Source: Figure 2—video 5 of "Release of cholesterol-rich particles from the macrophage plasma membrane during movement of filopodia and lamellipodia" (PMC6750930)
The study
Earlier work found ~30-nm particles, derived from the plasma membrane, on the surface around cultured macrophages. The authors use live-cell microscopy, electron microscopy and other methods to ask how these particles arise, and whether movement of the cell's filopodia and lamellipodia plays a part.

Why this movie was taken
It belongs to a set comparing mouse peritoneal macrophages given vehicle (DMSO), latrunculin A (5 µM, depolymerises actin) or blebbistatin (30 µM, inhibits myosin II). This one is labelled "Blebbistatin" and shows a single macrophage on a glass-bottom dish. It is a single-panel grey transmitted-light view; no fluorescent marker is described. The ~30-nm particles were examined separately by scanning electron microscopy. Images were taken every 5 min for a stated 18 h; no clock or scale bar is visible in the first and last frames. The legend does not say how long the cell had been in the drug before filming.

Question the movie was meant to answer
How do the shape and edge of a macrophage, including any filopodia and lamellipodia, behave over time in blebbistatin?

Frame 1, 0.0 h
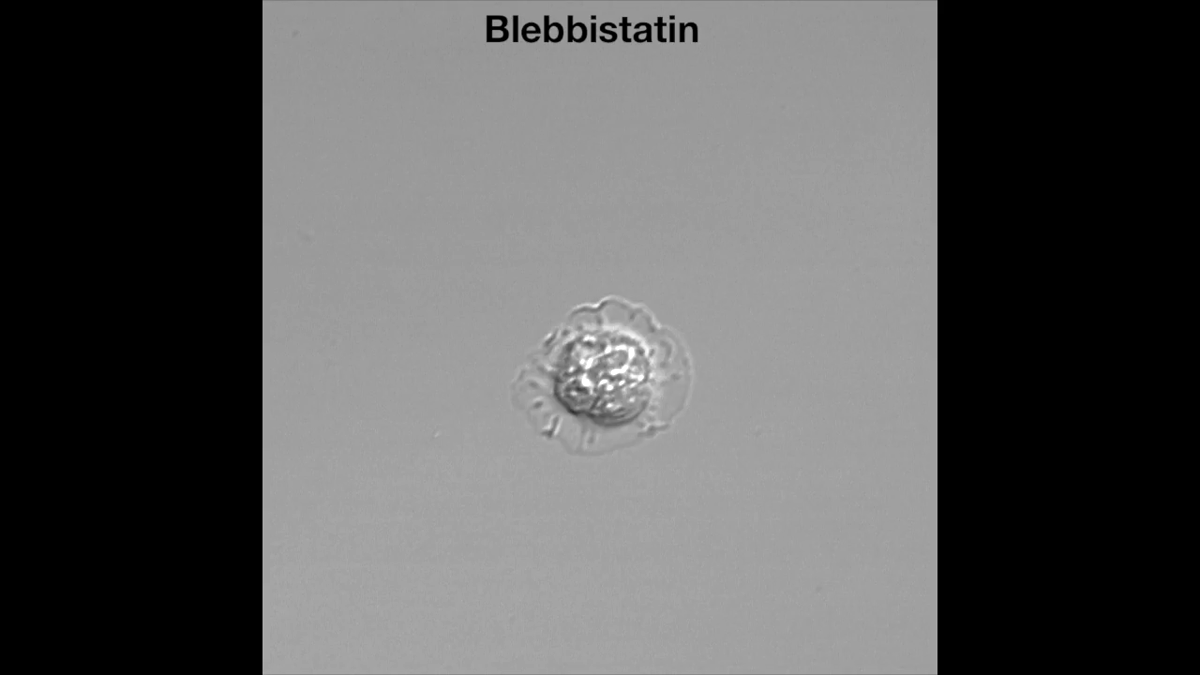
A mouse peritoneal macrophage adheres to glass by pushing out a thin, actin-filled lamella around a thick body that holds the nucleus, vesicles and lysosomes. Normally, Arp2/3-branched actin assembles at the margin to drive lamellipodia and ruffles, bundled actin supports filopodia, and myosin II pulls on the network behind, helping to retract the edge, release adhesions and bring up the rear. Blebbistatin blocks the myosin II motor but leaves actin free to polymerise, so the experiment asks what the edge does when it can still push but contracts poorly. That matters here because a retracting, adhering edge could leave bits of plasma membrane behind, though the ~30-nm particles themselves are far too small to see in this view.

At the start the macrophage is well attached and spread in nearly all directions, with no clear front or trailing tail. Its lamella forms an almost complete skirt around the domed, granular body. The margin is scalloped, with a more sharply outlined stretch that is probably ruffling or slightly lifted, and short radial ridges within the skirt are probably membrane folds or actin bundles. No long filopodia or retraction fibres are evident. Because the time already spent in drug is unknown, this shape cannot be taken as an untreated baseline.

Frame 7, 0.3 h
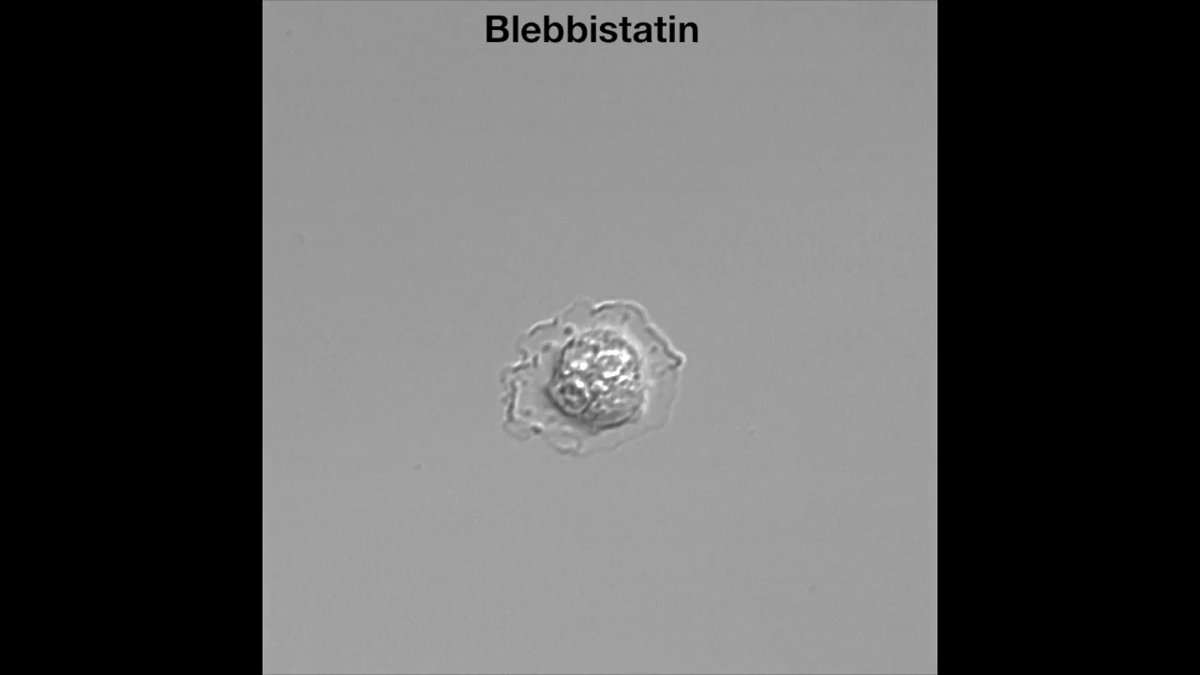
The macrophage is continually rebuilding its margin without travelling anywhere, so actin-driven protrusion is still active in blebbistatin. Within minutes, the sharply outlined, probably lifted stretches of edge give way to flat lamella and reappear elsewhere. A jagged flap pushes out on one side and is then smoothed or drawn back, while thick ruffles form along the opposite shoulder and the neighbouring flank. Local bursts of Arp2/3-branched actin probably drive this. The edge can fold back or withdraw with little myosin II activity because actin retrograde flow and membrane tension can also pull it in, though residual motor activity is possible.

The radial ridges of the first frame have largely gone, which favours transient membrane folds over stable actin bundles. Small round spots now dot the lamella; they could be vesicles, including macropinosomes closed from ruffles, or simply folds. The granular body stays central, the overall spread is similar, and no long filopodia or trailing retraction fibres are evident.

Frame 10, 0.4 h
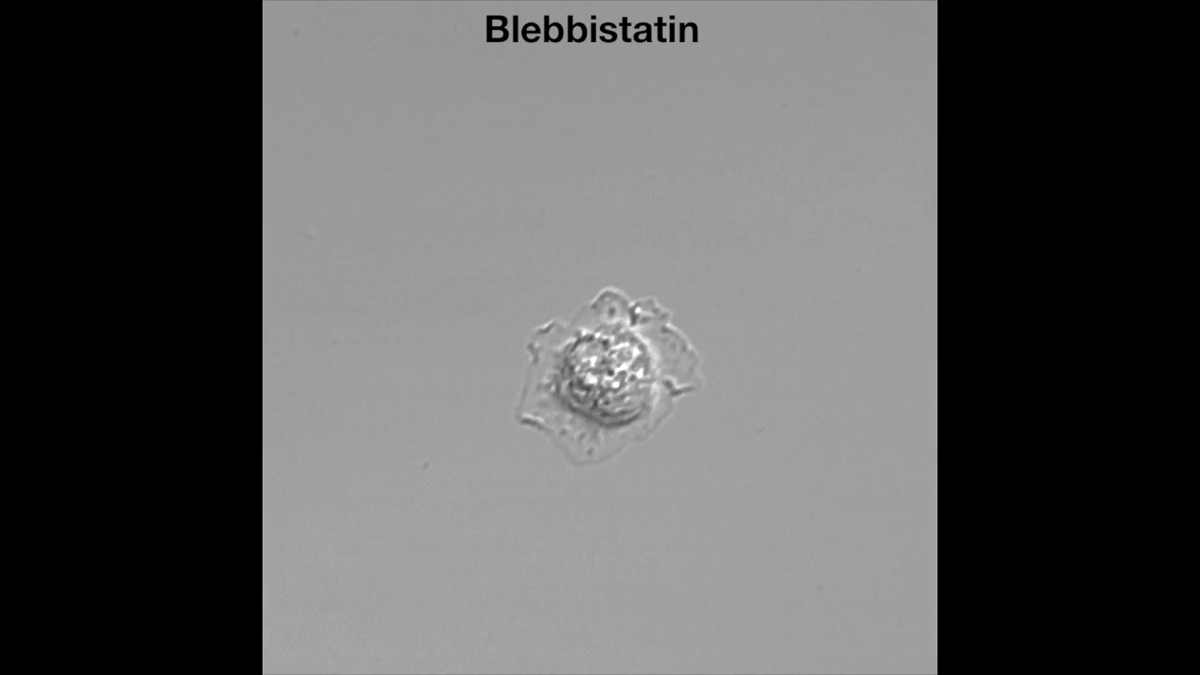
The macrophage is redistributing its lamella around a nearly stationary body, withdrawing on one flank while extending elsewhere. Most of the cell's apparent displacement is a shift of the field, since specks on the glass move with it. Allowing for that, the jagged, folded flank from 0.3 h has pulled in to a smoother, nearly straight edge between two corners, while a rounded lobe and a broad, ruffled flap push out on other sides and the lower skirt spreads a little.

The straight edge between corners suggests membrane held at adhesions and drawn taut between them. With myosin II blocked, membrane tension or actin turnover could produce this, though residual contraction remains possible. The new lobes are probably separate bursts of branched-actin assembly, with the thick creases between them marking folded membrane. Because the bursts are scattered, the cell still gains no stable front. A round compartment in the body is now less distinct, through rearrangement or a focus change. No long filopodia or retraction fibres are evident.

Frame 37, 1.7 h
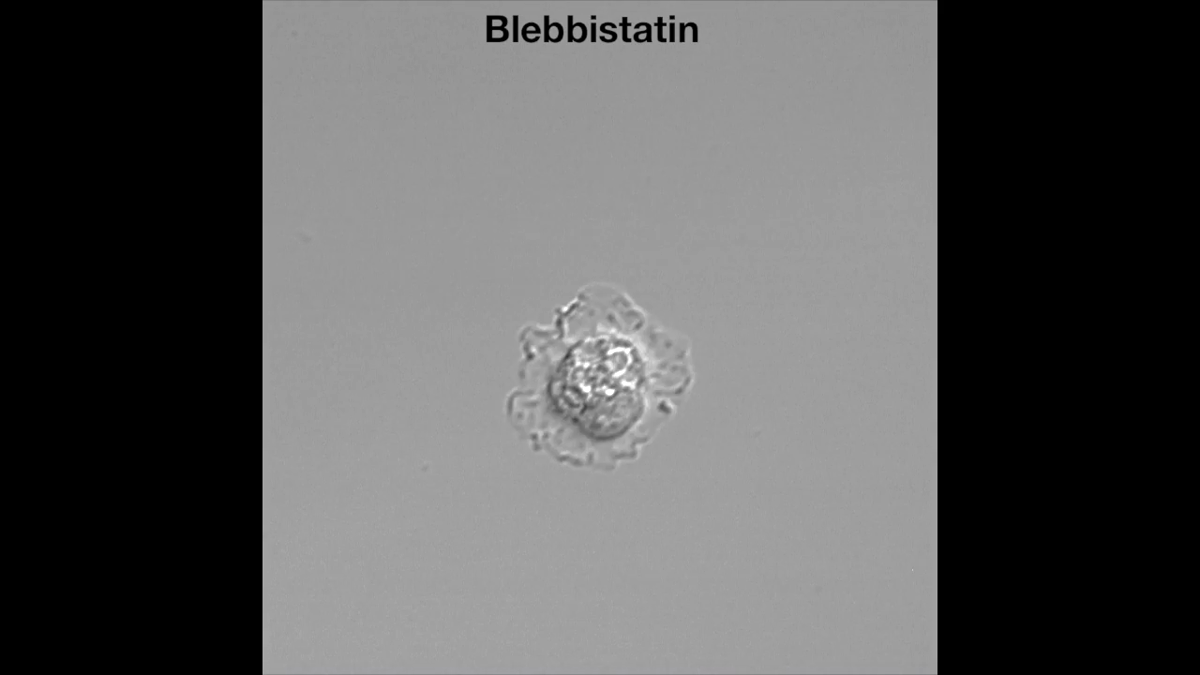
The macrophage keeps remodelling its margin without polarising, its body staying almost fixed relative to specks on the glass, while its spread area grows by nearly a tenth from 0.4 h. Ruffles rise and flatten on different flanks, and the lamella briefly widens along one axis before spreading more evenly again. By 1.7 h several folded lobes, separated by notches, surround the body. Such local cycles suggest that branched-actin assembly still drives protrusion and that the edge can still withdraw in blebbistatin, though neither shows how completely myosin II is blocked. The taut flank seen at 0.4 h has given way to lobes, so any adhesions pinning it were temporary.

At 0.7 h a small drifting body touches the margin of one flank, and by the next image it has left. The cell therefore did not hold it, and no cup formed around it. A looped ruffle near the margin appeared at about 1.3 h and was gone by 1.5 h; it may have been a macropinocytic cup, but no vesicle can be followed inward from it.

Within the body, vesicles now crowd one side and a smoother, rounded domain, probably the nucleus, stands out on the other. The round compartment that faded at 0.4 h is distinct again, so it had not been lost. Long filopodia and retraction fibres remain absent.

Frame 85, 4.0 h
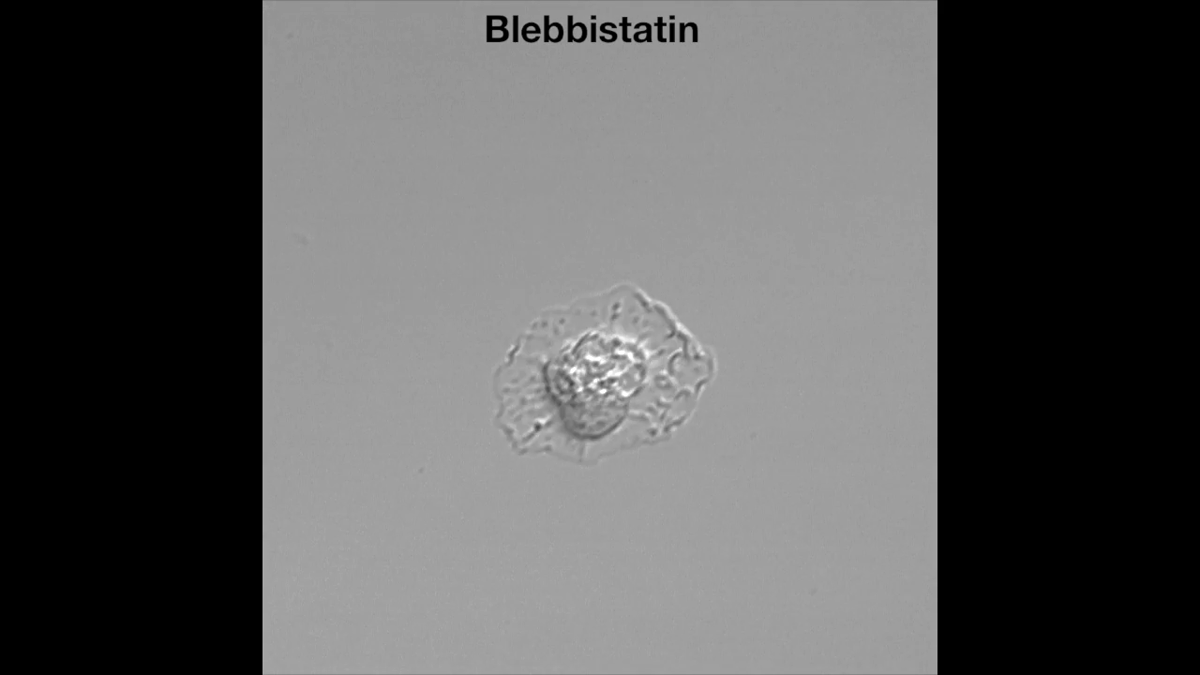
The macrophage is now spreading more widely while still going nowhere: its lamella lengthens on two opposite flanks, growing roughly 10–15% wider along that axis while the other stays similar, and its spread area rises by about 15%. Much of that gain comes in one step near 3.3 h, so protrusion outpaces withdrawal in bursts. Reduced myosin II contraction could allow this, but continued settling on the glass could do the same, and in REF52 fibroblasts higher blebbistatin doses cause ruffling and retraction instead (PMC3396643). Because both flanks advance, the cell becomes oval without choosing a front.

Faster ruffle cycles run on top of this growth. A looped fold at one corner at 2.5 h is gone by 2.9 h, heavy ruffles along the shoulder near 3.2 h lie flat by 3.6 h, and new rounded folds, possibly macropinocytic cups, now occupy the opposite flank.

The vesicles have stayed on one side and the smooth probable nucleus on the other throughout, so internal order outlasts the margin's turnover. Straight radial lines within the lamella may be folds or actin bundles; none extends outward as a long filopodium.

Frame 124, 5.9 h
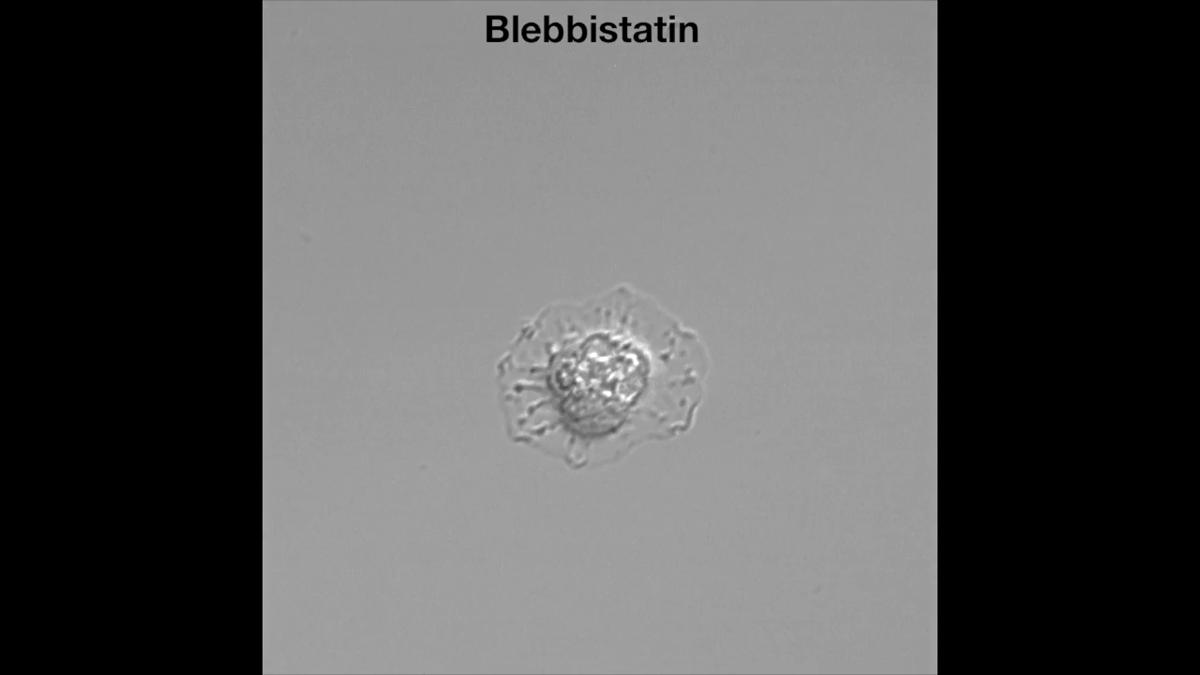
The macrophage has almost stopped gaining area, so protrusion and withdrawal are now roughly balanced around its edge. The spread area rises by only about 2% after 4.0 h, and the long axis is slightly shorter and the outline rounder. Faster spreading has therefore given way to a near pause. A lamella limited by membrane tension or available adhesion could settle this way.

Ruffling continues within that balance. The folded corner loses its looped folds by 4.3 h, a scalloped ruffle borders that flank at 4.7 h, and much of the margin lies thin and smooth at 5.3 h before new folds form. A small loop now sits at the margin beyond the probable nucleus; it could be a ruffle or an early macropinocytic cup.

Short radial ridges, some with knobbed ends, now stand out between the body and one flank. Their rearrangement suggests folds or transient bundles. Granules partly obscure the probable nuclear domain, so the internal boundary is less fixed than I described. Long filopodia and retraction fibres remain absent.

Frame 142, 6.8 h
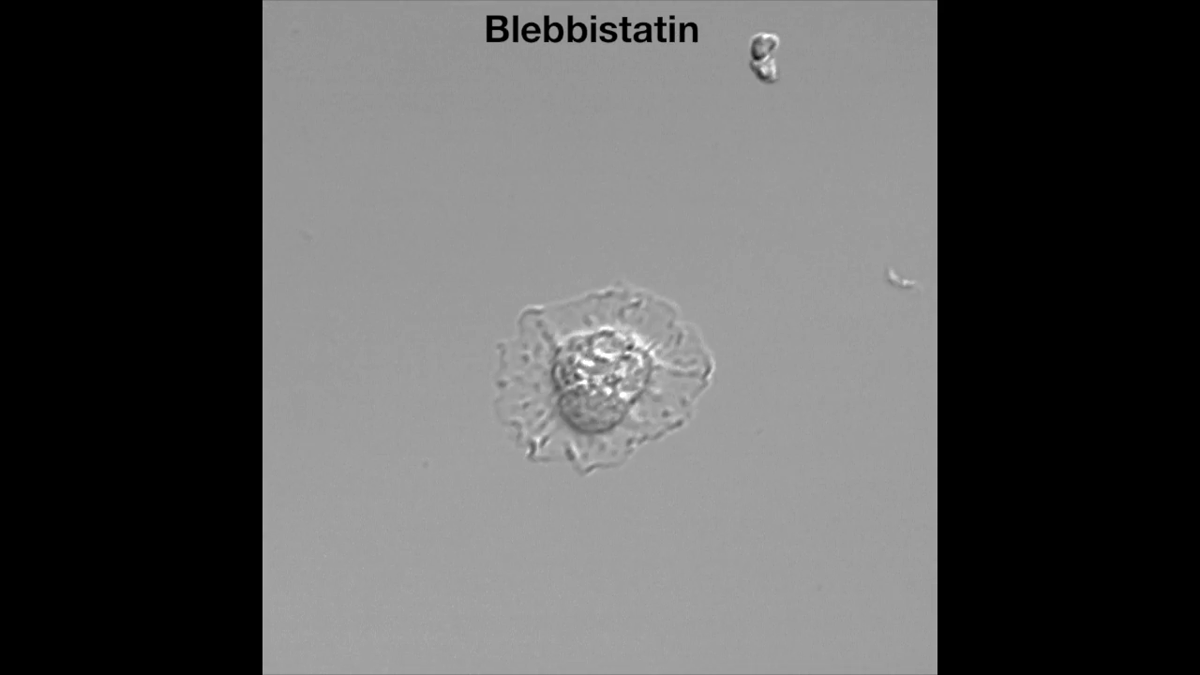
The macrophage enlarges its lamella by several per cent while replacing almost every fold in it, so protrusion has again moved slightly ahead of withdrawal. The spread area climbs from one image to the next between 6.2 and 6.8 h, more than the usual image-to-image fluctuation, yet no front forms. The prominent radial ridges of 5.9 h are largely replaced by scattered spots and short marks by 6.3 h, favouring folds or short-lived bundles over stable cables.

The marginal loop beyond the nucleus collapses to a knob at 6.0 h and is gone by 6.2 h, with no vesicle seen moving inward, so it may simply have been a ruffle. At 6.6 h a sinuous fold joins one shoulder of the body to the margin, then largely flattens by 6.8 h as the lamella there fills out into a squarer lobe. Local actin assembly probably drives this refilling.

The smooth probable nucleus is sharply set off from the vesicles again, so its earlier blurring was temporary. Long filopodia and retraction fibres remain absent; the separate objects now nearby appear to have drifted in and are not evidence of shedding.

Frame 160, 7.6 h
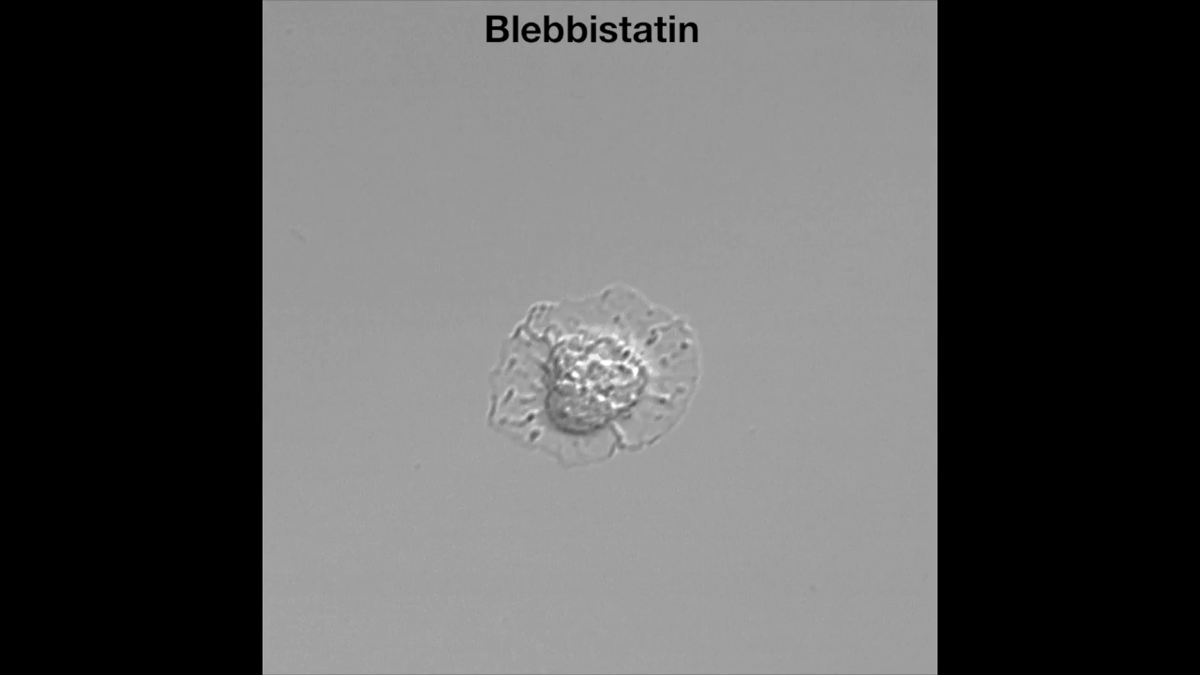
The macrophage swaps one protruding lobe for another and gives back the several per cent of spread area it had just gained, while its body stays put relative to specks on the glass. Withdrawal therefore still works in blebbistatin and can briefly outpace protrusion. The pointed corner of 6.8 h, joined to the body by a radial fold, crumples at 6.9 h and is replaced by a blunter front by 7.1 h. A notch then separates two lobes at 7.2 h, fills by 7.3 h, and the flank becomes a smooth arc by 7.5 h. Probably a burst of branched actin bridges the gap faster than any remaining contraction can deepen it.

A new radial fold reaches the margin at 7.5 h and shrinks by 7.6 h, while another now lies at the seam between two lobes lower on the cell. Folds may therefore form where neighbouring lobes meet and excess membrane buckles. Fresh folds also crowd the opposite shoulder.

Granules again encroach on the probable nucleus, through rearrangement or focus. The paired object passes by and leaves, supporting drift rather than shedding. Long filopodia and retraction fibres remain absent.

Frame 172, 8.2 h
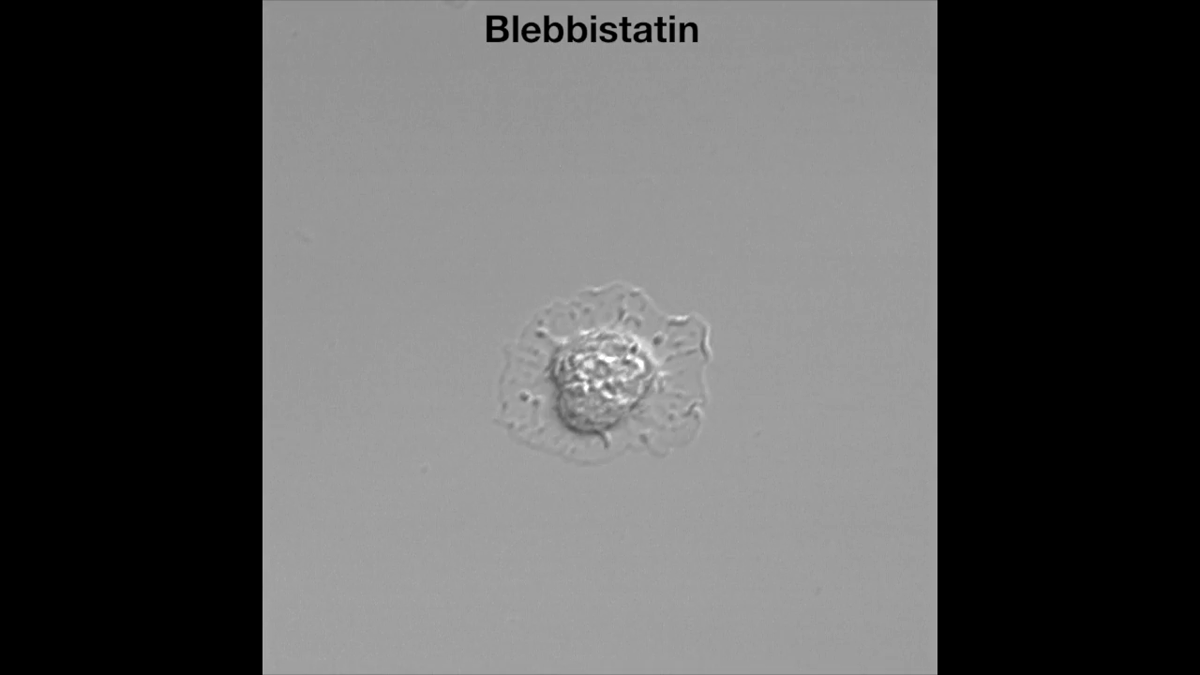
The macrophage keeps its spread area by starting protrusions at changing sites, and one shoulder beside the vesicle-rich side has now been used twice. A small rounded lobe with a thick, folded rim pushes out there at 7.9 h, has merged into a smooth edge by 8.1 h, and is replaced by a broader, squared lobe at 8.2 h. Local actin assembly may be restarting there after a pause, but two bursts do not establish a rhythm, and neither becomes a lasting front.

The lower seam fold is gone by 7.8 h, when a new fold runs from the body toward a small lobe on the opposite margin; it too is gone by 7.9 h. That supports buckling near lobe boundaries, but the short hooked fold now beside the probable nucleus ends within the lamella, so not every fold needs a seam.

The probable nuclear domain, clear again from 7.8 h, now looks more textured, perhaps from overlying membrane or focus. The body stays in place, and no long filopodia or retraction fibres are evident.

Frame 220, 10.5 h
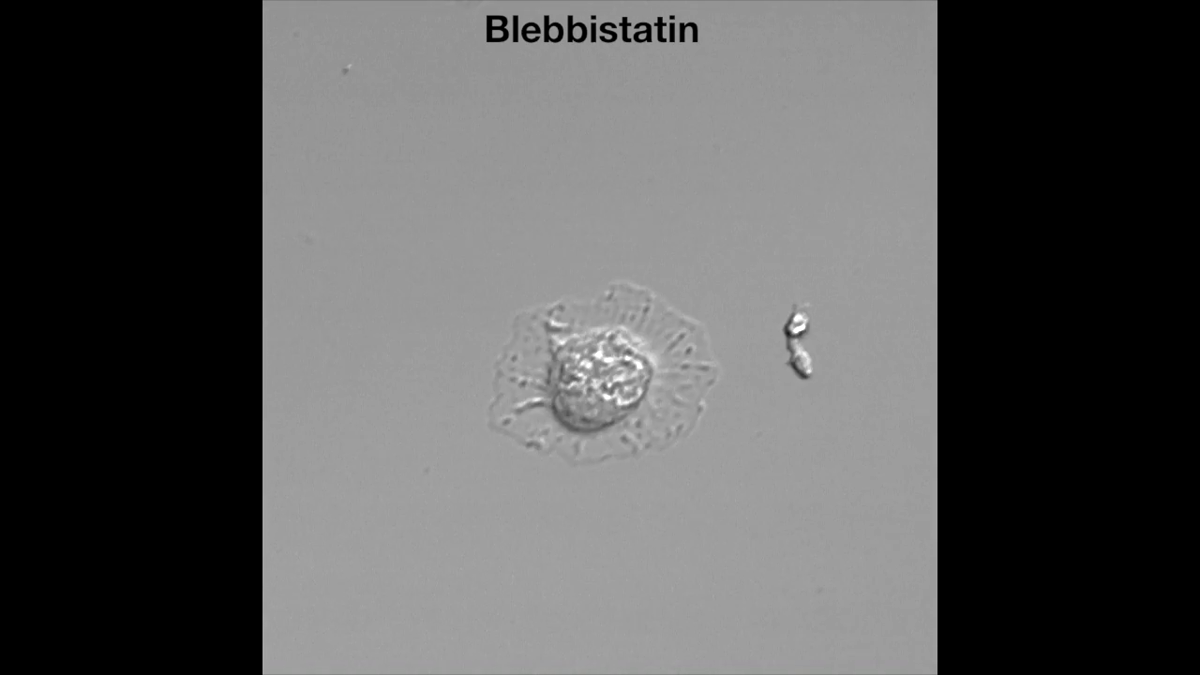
The macrophage still spreads in all directions without choosing a front, and becomes about 7% wider while its height hardly changes. By 8.6 h the squared lobe's thick rim has flattened and the notch below it has filled. At 10.0 h a pointed, folded lobe juts from the vesicle-rich flank, but it has been resorbed by the next image; at 10.2 h a thick folded rim lifts along the margin beyond the probable nucleus and is gone by 10.4 h. The body holds its place relative to specks on the glass. Protrusion probably keeps refilling gaps, and even the larger lobes are withdrawn before one can become a front.

Membrane folds keep moving to new sites. Ruffles line a lower flank at 8.6 h, and a thick fold crosses the previously active shoulder at 9.0 h, weakly supporting repeated local activity there. At 9.4 h a short fold lies beside the body near a small rounded lobe, and both are gone by 9.7 h.

Thin ridges now fan out on the vesicle-rich side. They may be actin bundles or membrane buckled between adhesions, but none projects as a long filopodium. The hooked fold has disappeared and the probable nucleus is smooth again, so overlying membrane or focus probably caused its texture at 8.2 h. The pair of objects nearby appears suddenly and unattached, consistent with drift.

